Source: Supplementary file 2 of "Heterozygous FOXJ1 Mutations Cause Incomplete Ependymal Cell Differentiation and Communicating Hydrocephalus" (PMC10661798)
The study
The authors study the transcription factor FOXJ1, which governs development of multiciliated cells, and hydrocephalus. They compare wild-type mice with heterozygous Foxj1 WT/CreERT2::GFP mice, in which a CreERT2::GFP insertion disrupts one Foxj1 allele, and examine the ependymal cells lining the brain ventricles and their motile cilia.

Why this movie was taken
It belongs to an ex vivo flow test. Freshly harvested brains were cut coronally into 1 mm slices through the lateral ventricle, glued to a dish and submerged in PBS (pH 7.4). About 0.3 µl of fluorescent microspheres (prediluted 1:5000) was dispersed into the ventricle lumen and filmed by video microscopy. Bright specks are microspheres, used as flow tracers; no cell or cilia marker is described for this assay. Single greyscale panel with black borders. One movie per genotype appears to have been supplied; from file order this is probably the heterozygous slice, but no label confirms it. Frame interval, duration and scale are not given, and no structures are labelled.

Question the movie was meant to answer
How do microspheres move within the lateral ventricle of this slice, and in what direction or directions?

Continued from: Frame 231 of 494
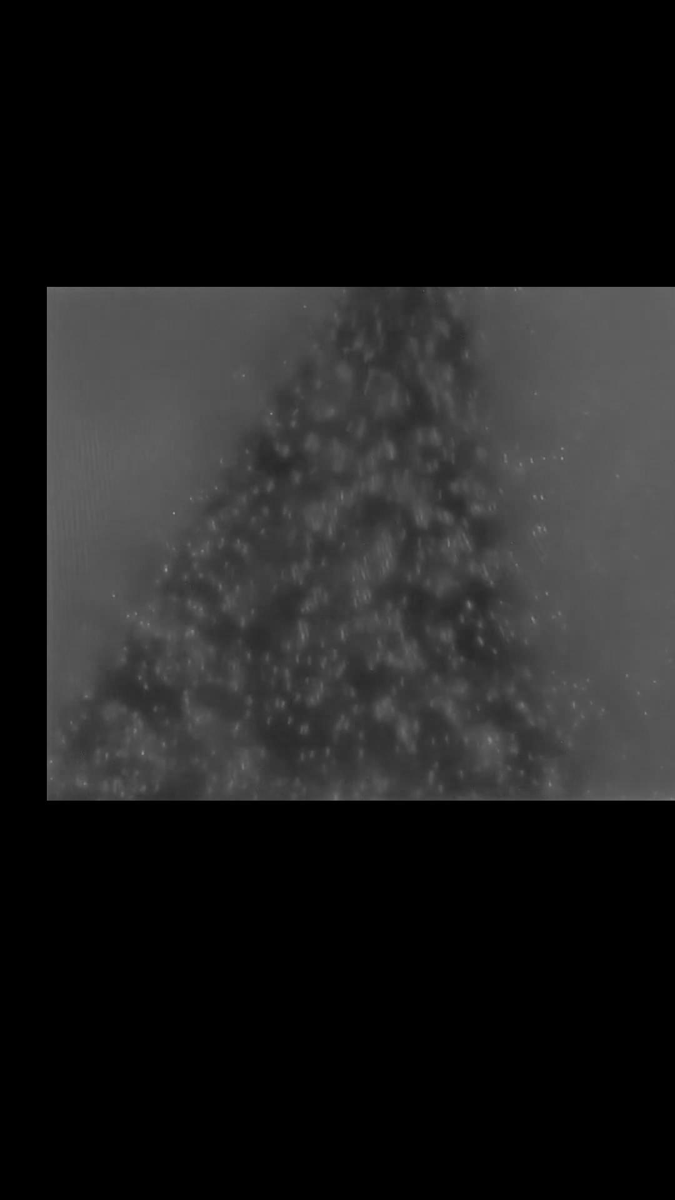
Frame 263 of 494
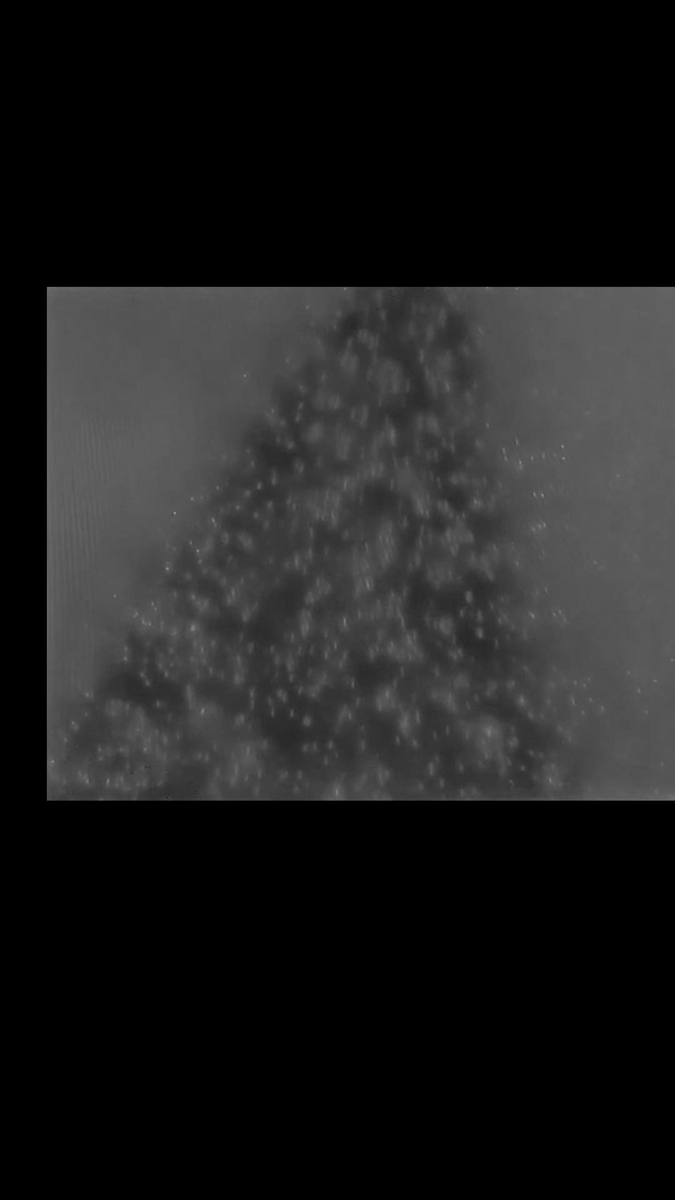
The ventricular fluid advances again toward the narrow end in one step midway through the interval, then holds that pattern. Direction and rough step size match the previous interval, so there is no reversal or obvious run-down, though uneven image sampling cannot rule out slow fading of a current left by adding the beads.

Mid-channel beads again lead. Bright beads near the wall opposite the sloping one cover little more than half the core's distance, and beads deep in the wide part also lag. Blurred clusters nearer the apex travel about half again as far as those deep beads, so the stream still quickens along the taper, though in this step by less than the doubling seen in several earlier ones. Reference beads on the sloping side stay fixed.

The slow margins persist, which still fits bulk flow dragged by its walls better than a fast layer propelled by local ependymal cilia. Beads at different depths could hide such a layer, and pumping elsewhere remains a guess. Late sharpening of many beads, without displacement, is an image refresh and not new transport.

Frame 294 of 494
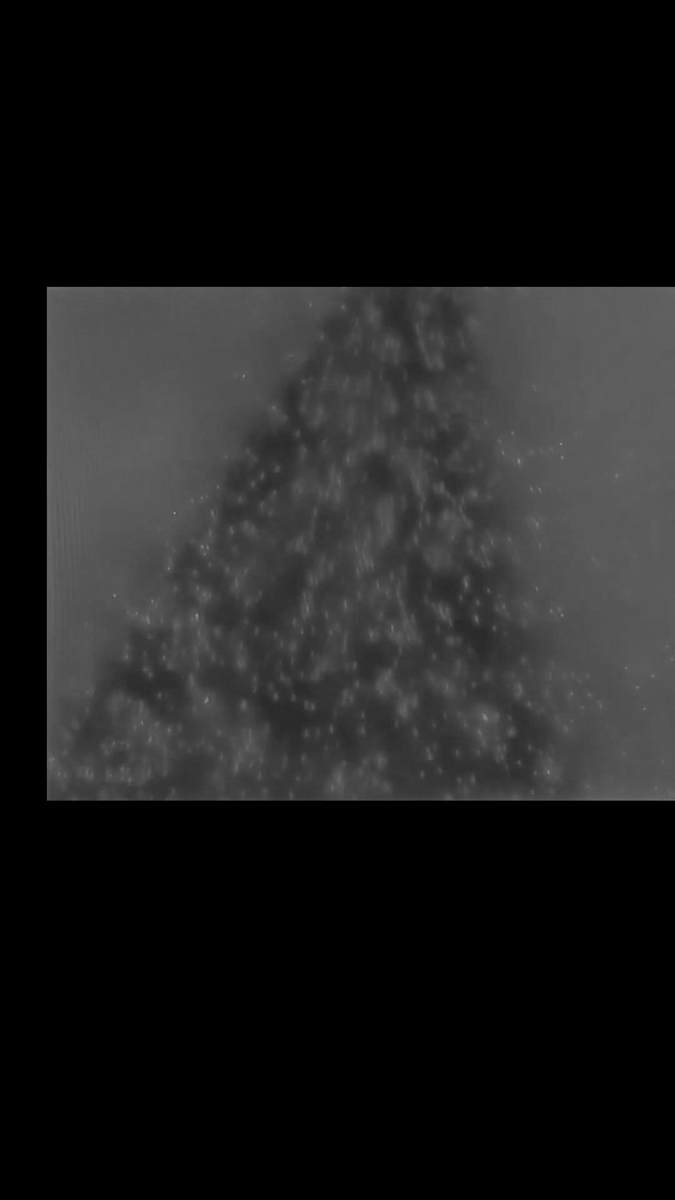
The luminal fluid advances twice more toward the narrow end, once early and once at the close of the interval, with no reversal. The second step is about a fifth shorter than the first everywhere in the lumen, so the pace of the whole stream varies, unless the images are unevenly spaced in time. Mid-channel beads again lead, and beads nearer the apex move furthest. Bright beads near the wall opposite the sloping one cover roughly half the core's distance, and the cluster in the wide corner beside the sloping wall barely moves. That corner is probably sheltered from the main stream.

Sharp beads over the sloping-side tissue stay fixed, but beads over the opposite tissue again creep the same way as the luminal flow. Those nearest the lumen creep more than those a little farther out, as fluid shearing above the slice would carry them, whereas flexing tissue should move neighbours nearly together. The current therefore probably extends above the cut margin. Motion over non-ependymal tissue leaves room for a bath current, without excluding a ciliary contribution inside the ventricle.

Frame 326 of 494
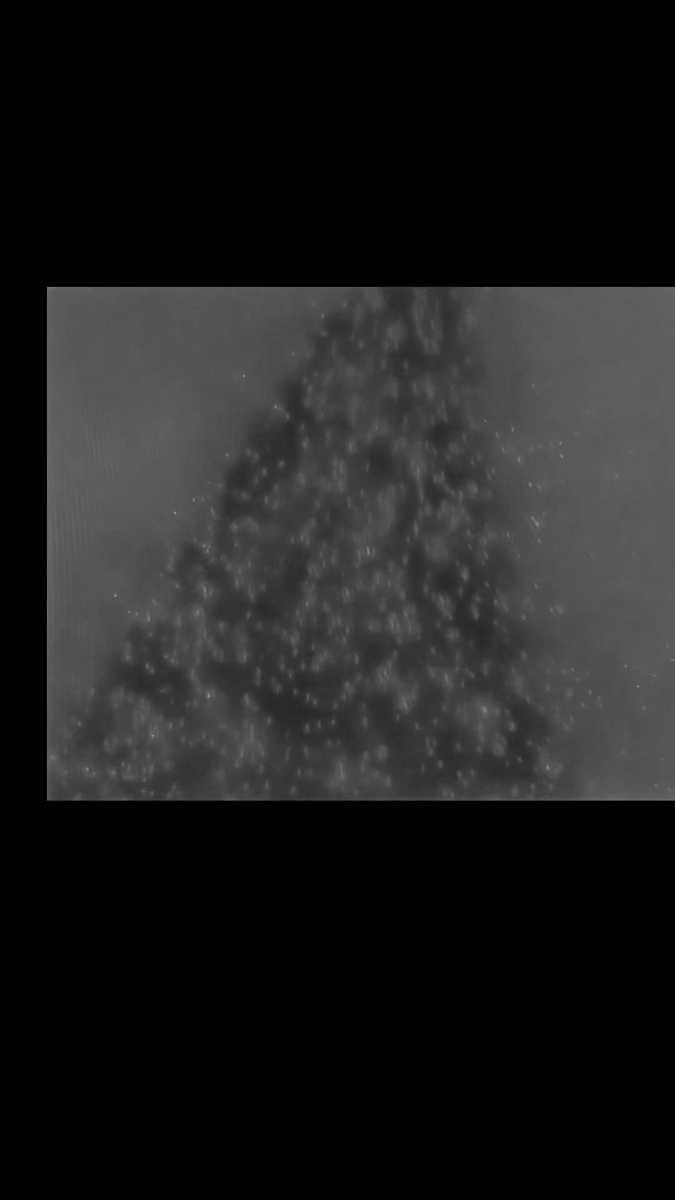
The ventricular fluid takes one more step toward the narrow end, late in the interval, then holds that pattern. Mid-channel beads lead, and those nearer the apex move furthest. Bright beads near the wall opposite the sloping one cover roughly half the core's distance, beads deep in the wide part about two-thirds, and the sheltered wide corner changes little. Many beads sharpen or fade at the same step, so the new specks may be an image refresh and not arrivals.

Over the opposite tissue, beads nearest the lumen creep with the flow, those farther out creep less, and the outermost hardly move. Beads on the sloping side stay fixed. A creep that fades with distance from the lumen makes flexing of the whole tissue flank less likely and gives little support for a uniform current across the bath. A weak spill-over of luminal flow above the cut margin is probable. The stream therefore looks largely a property of the ventricle, which leaves room for ependymal cilia elsewhere to drive it, though residual motion from injecting the beads would also be centred there.

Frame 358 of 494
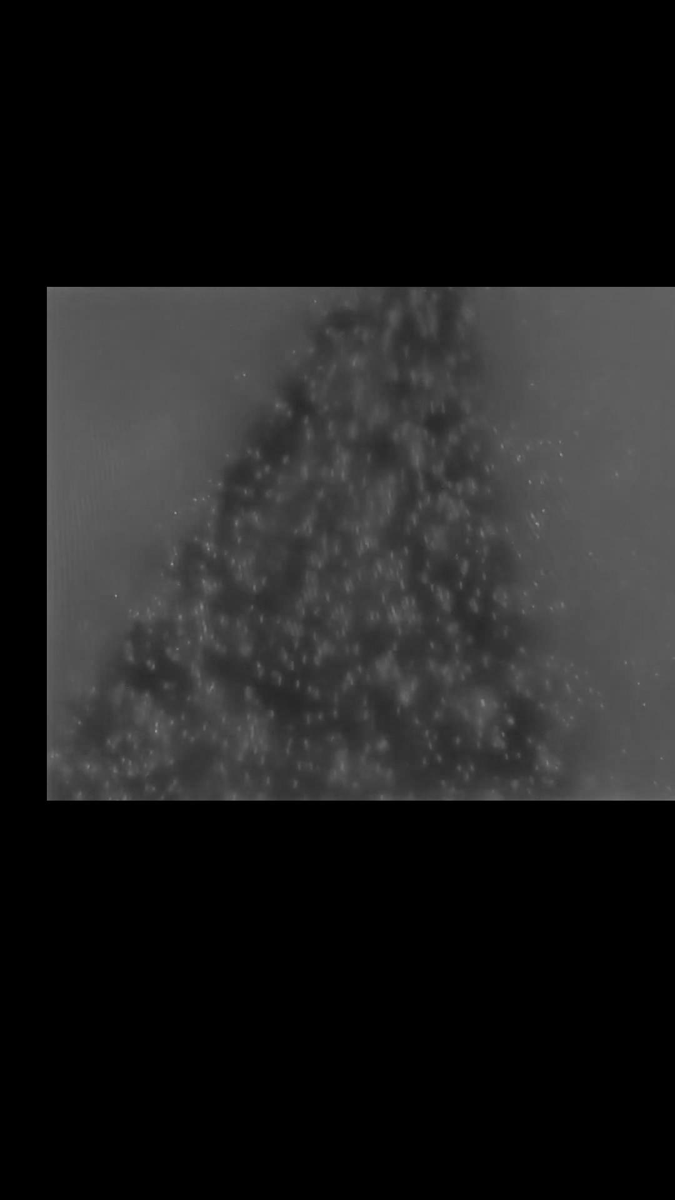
The ventricular fluid advances once more toward the narrow end, in a single step near the middle of the interval, and then holds that pattern. Direction and rough step size match the preceding ones, so the current has neither reversed nor obviously died away.

The faster core and the taper effect both persist. Mid-channel beads move more than twice as far as beads toward the sloping wall and about half again as far as those toward the opposite one, and beads near the narrow end cover nearly twice the distance of those deep in the wide part. Sharp beads just inside the sloping wall move only a fraction as far as the core, and those on its tissue stay fixed. Drag probably slows fluid there, though some of these beads may lie deeper or touch the lining. A bright bead pair in mid-lumen fades at the step, which could be focus or image refresh.

Ependymal cilia beating strongly along that wall should hasten nearby beads, and no such layer appears. Cilia elsewhere, or a persistent bulk current, remain equally possible sources.

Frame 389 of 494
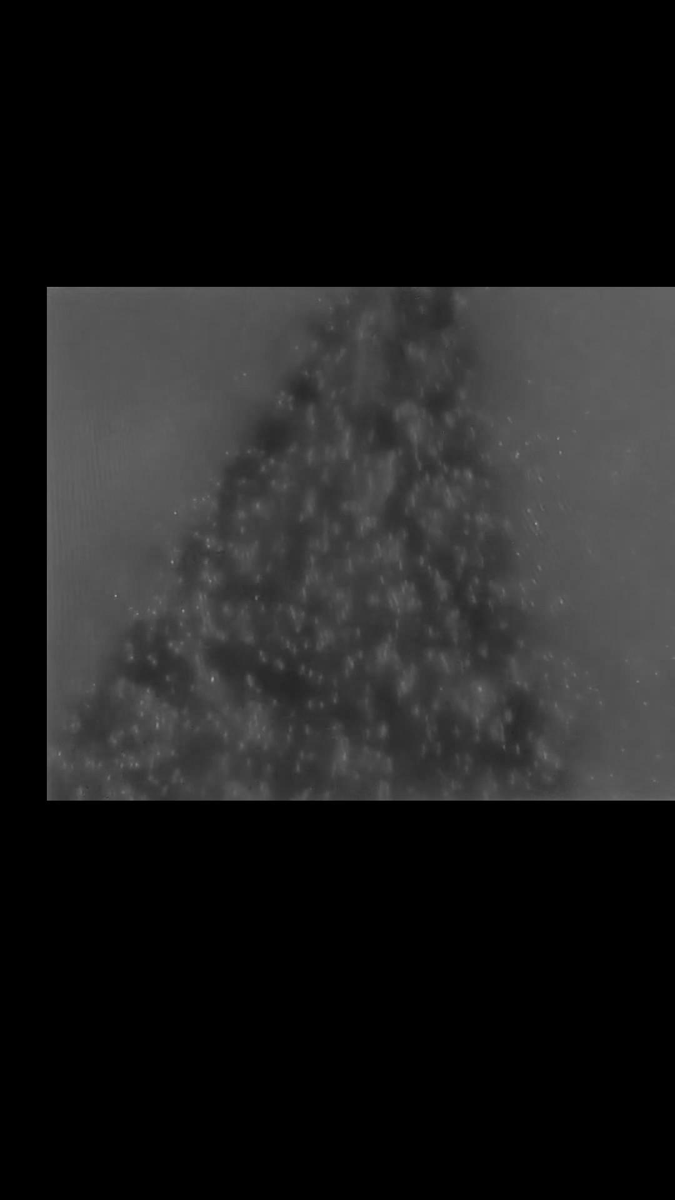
The ventricular fluid takes two more steps toward the narrow end, one early and one at the close of the interval. The two are equal, but across the lumen both are about a sixth shorter than the opening steps of the clip. If the images are evenly spaced, the current may be weakening slowly, as a motion left over from adding the beads would, although step size also fluctuates by about a tenth.

Many neighbouring beads keep their arrangement as they travel, so the stream looks smooth and laminar, with little mixing. That is expected at this scale, where viscosity dominates. Mid-channel beads again lead, while bright beads near the opposite wall cover about half that distance.

Beads on the sloping-side tissue stay fixed, and sharp ones just inside that wall barely move. Because the fastest groups are mostly blurred, they probably lie at another depth, so this contrast may not be purely wall drag. Ependymal cilia could still contribute to such a smooth current, but the beads show no wall-led layer and cannot identify its source.

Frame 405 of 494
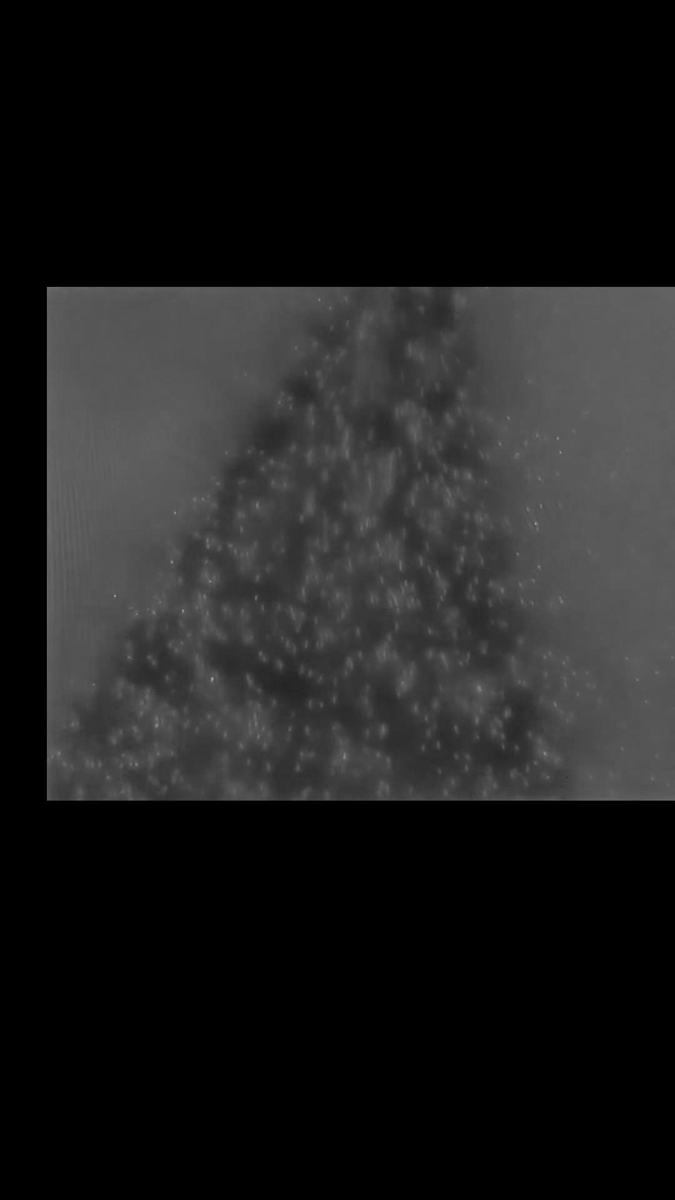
The ventricular fluid shows no measurable new transport in this interval. The mid-lumen streaks, the bead groups in the wide part and the bead-poor pockets all keep their places, as do the beads fixed on the tissue. Many luminal beads sharpen early on, and some specks over the tissue opposite the sloping wall fade, but without coherent displacement these changes are most likely image refresh.

The current has probably not stopped. Mid-lumen beads still appear as streaks along the channel while beads on the sloping-side tissue are compact points, which is expected if the fluid was moving during the exposure. Ciliary drive or a bulk current would not be expected to halt every bead at every depth together and leave those streaks, so a repeated, sparsely sampled image explains the hold better. The interval therefore adds nothing about whether ependymal cilia power the stream.

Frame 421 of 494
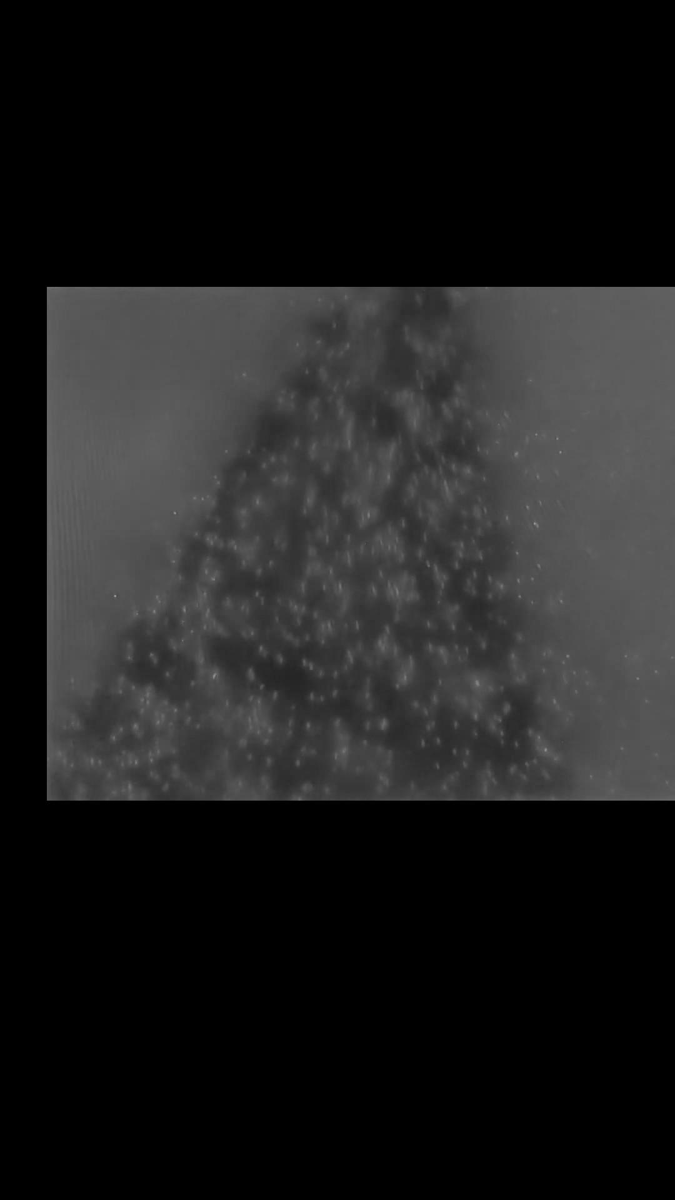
The ventricular fluid is moving toward the narrow end again, which supports my reading of the last hold as a repeated image and not a stalled current. Everything moves in one step about midway through the interval, then holds. The step is the shortest so far, about a fifth below the clip's usual size across the whole lumen, which adds to the hint of a slowly weakening current.

The current quickens along the taper. A mid-lumen bead group with its long streaks, nearer the apex, advances roughly twice as far as beads deep in the wide part. Beads toward the sloping wall also lag, those on its tissue stay fixed, and those over the opposite tissue barely creep. Streaks near the opposite wall lean slightly parallel to it, toward the midline. Fluid squeezed through a narrowing channel should speed up and converge like this, although unequal bead depths could exaggerate it.

The lining again shows no fast layer beside it. Ependymal cilia beyond this region could draw the fluid along, but so could a persistent bulk current.

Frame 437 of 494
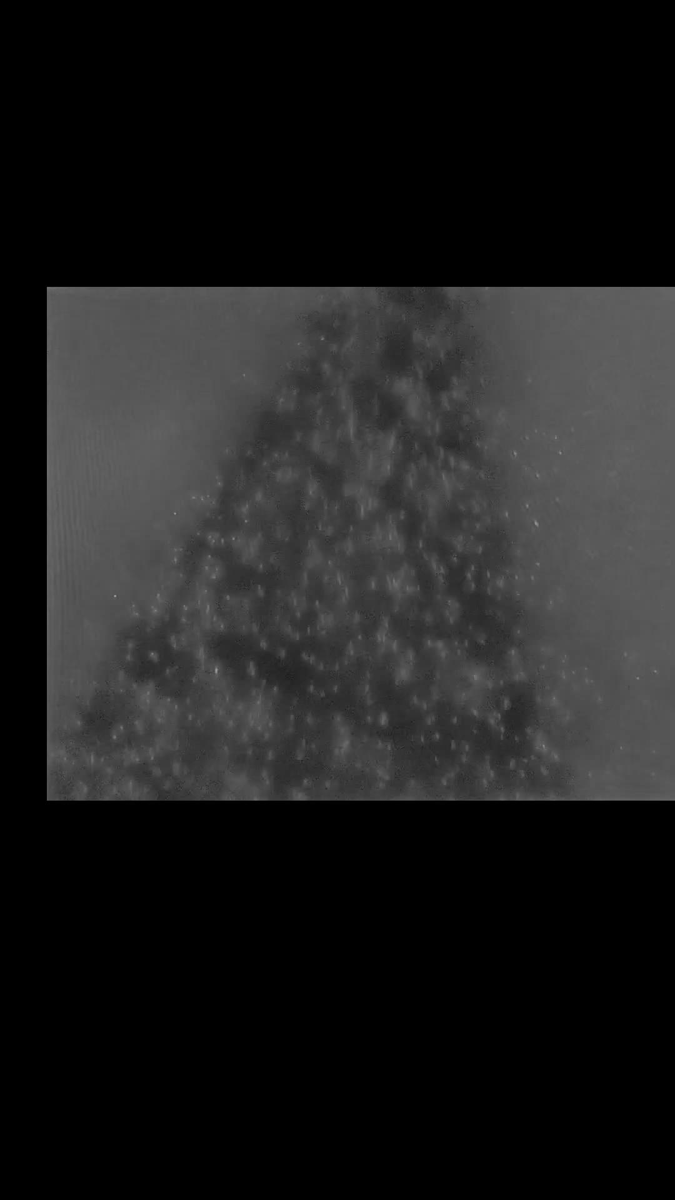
The ventricular fluid takes one more step toward the narrow end, at the very close of an otherwise static interval, so the one-way stream persists late into the clip. The step is short, like the last one. Beads near the apex again travel nearly twice as far as beads deep in the wide part, so the stream still quickens along the taper, although loss of sharpness at the same step limits the matching of single streaks.

Across the channel the contrast holds: beads low beside the opposite wall move about half as far as the core, and those in the sheltered corner by the sloping wall move least. Beads on the sloping-side tissue stay fixed. Viscous drag at the walls probably explains this, with unequal bead depths contributing.

Such persistent, unidirectional transport would be compatible with ependymal pumping elsewhere in the ventricle, but without a fast layer at these walls or a flow control, bulk current remains an equally possible source.

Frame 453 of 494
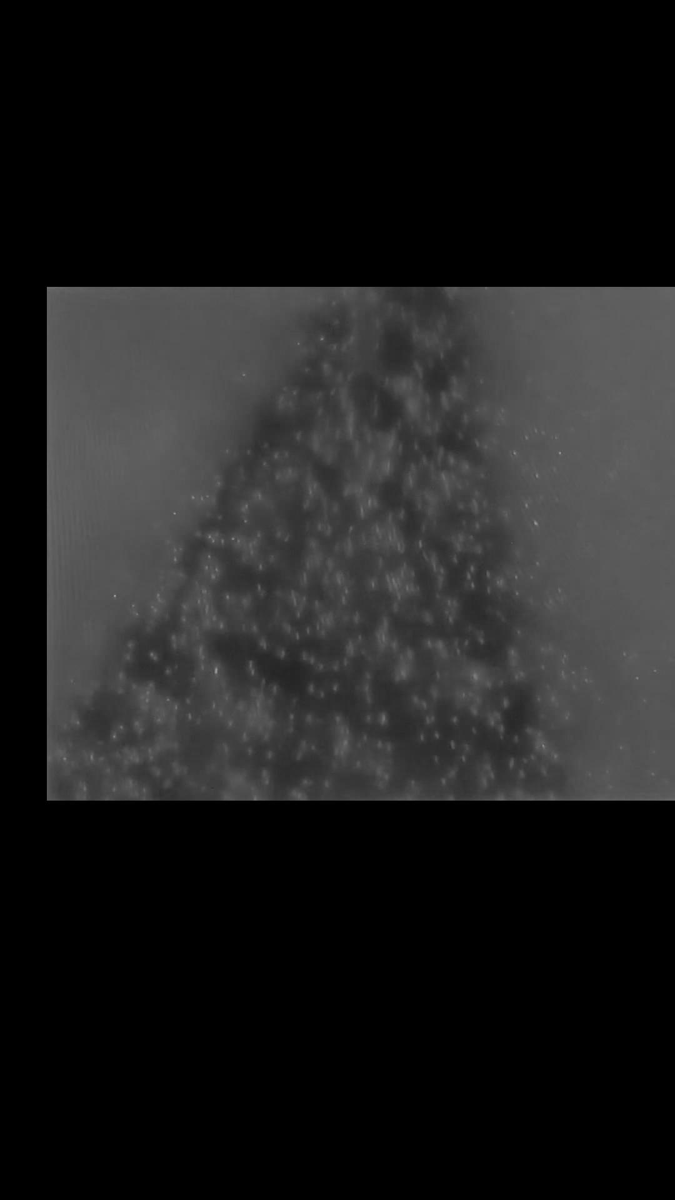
The luminal fluid shows no measurable new transport here: the mid-lumen streaks, bead groups and bead-poor pockets keep their places, as do the beads on the tissue. They only sharpen early on, as in the previous hold, so this is most likely one repeated image and not a stalled current.

The sharper image does offer a separate hint about speed. If the streaks are motion during the exposure, their length reports local flow: they are longest in mid-lumen toward the narrow end, shorter toward the walls and deep in the wide part, and nearly absent in beads on the tissue. Those on the side opposite the sloping wall tilt slightly parallel to that wall, toward midline. This agrees with the measured steps, in which fluid speeds up and converges along the taper, although defocus also changes bead shape. It does not show whether ependymal cilia supply the drive.

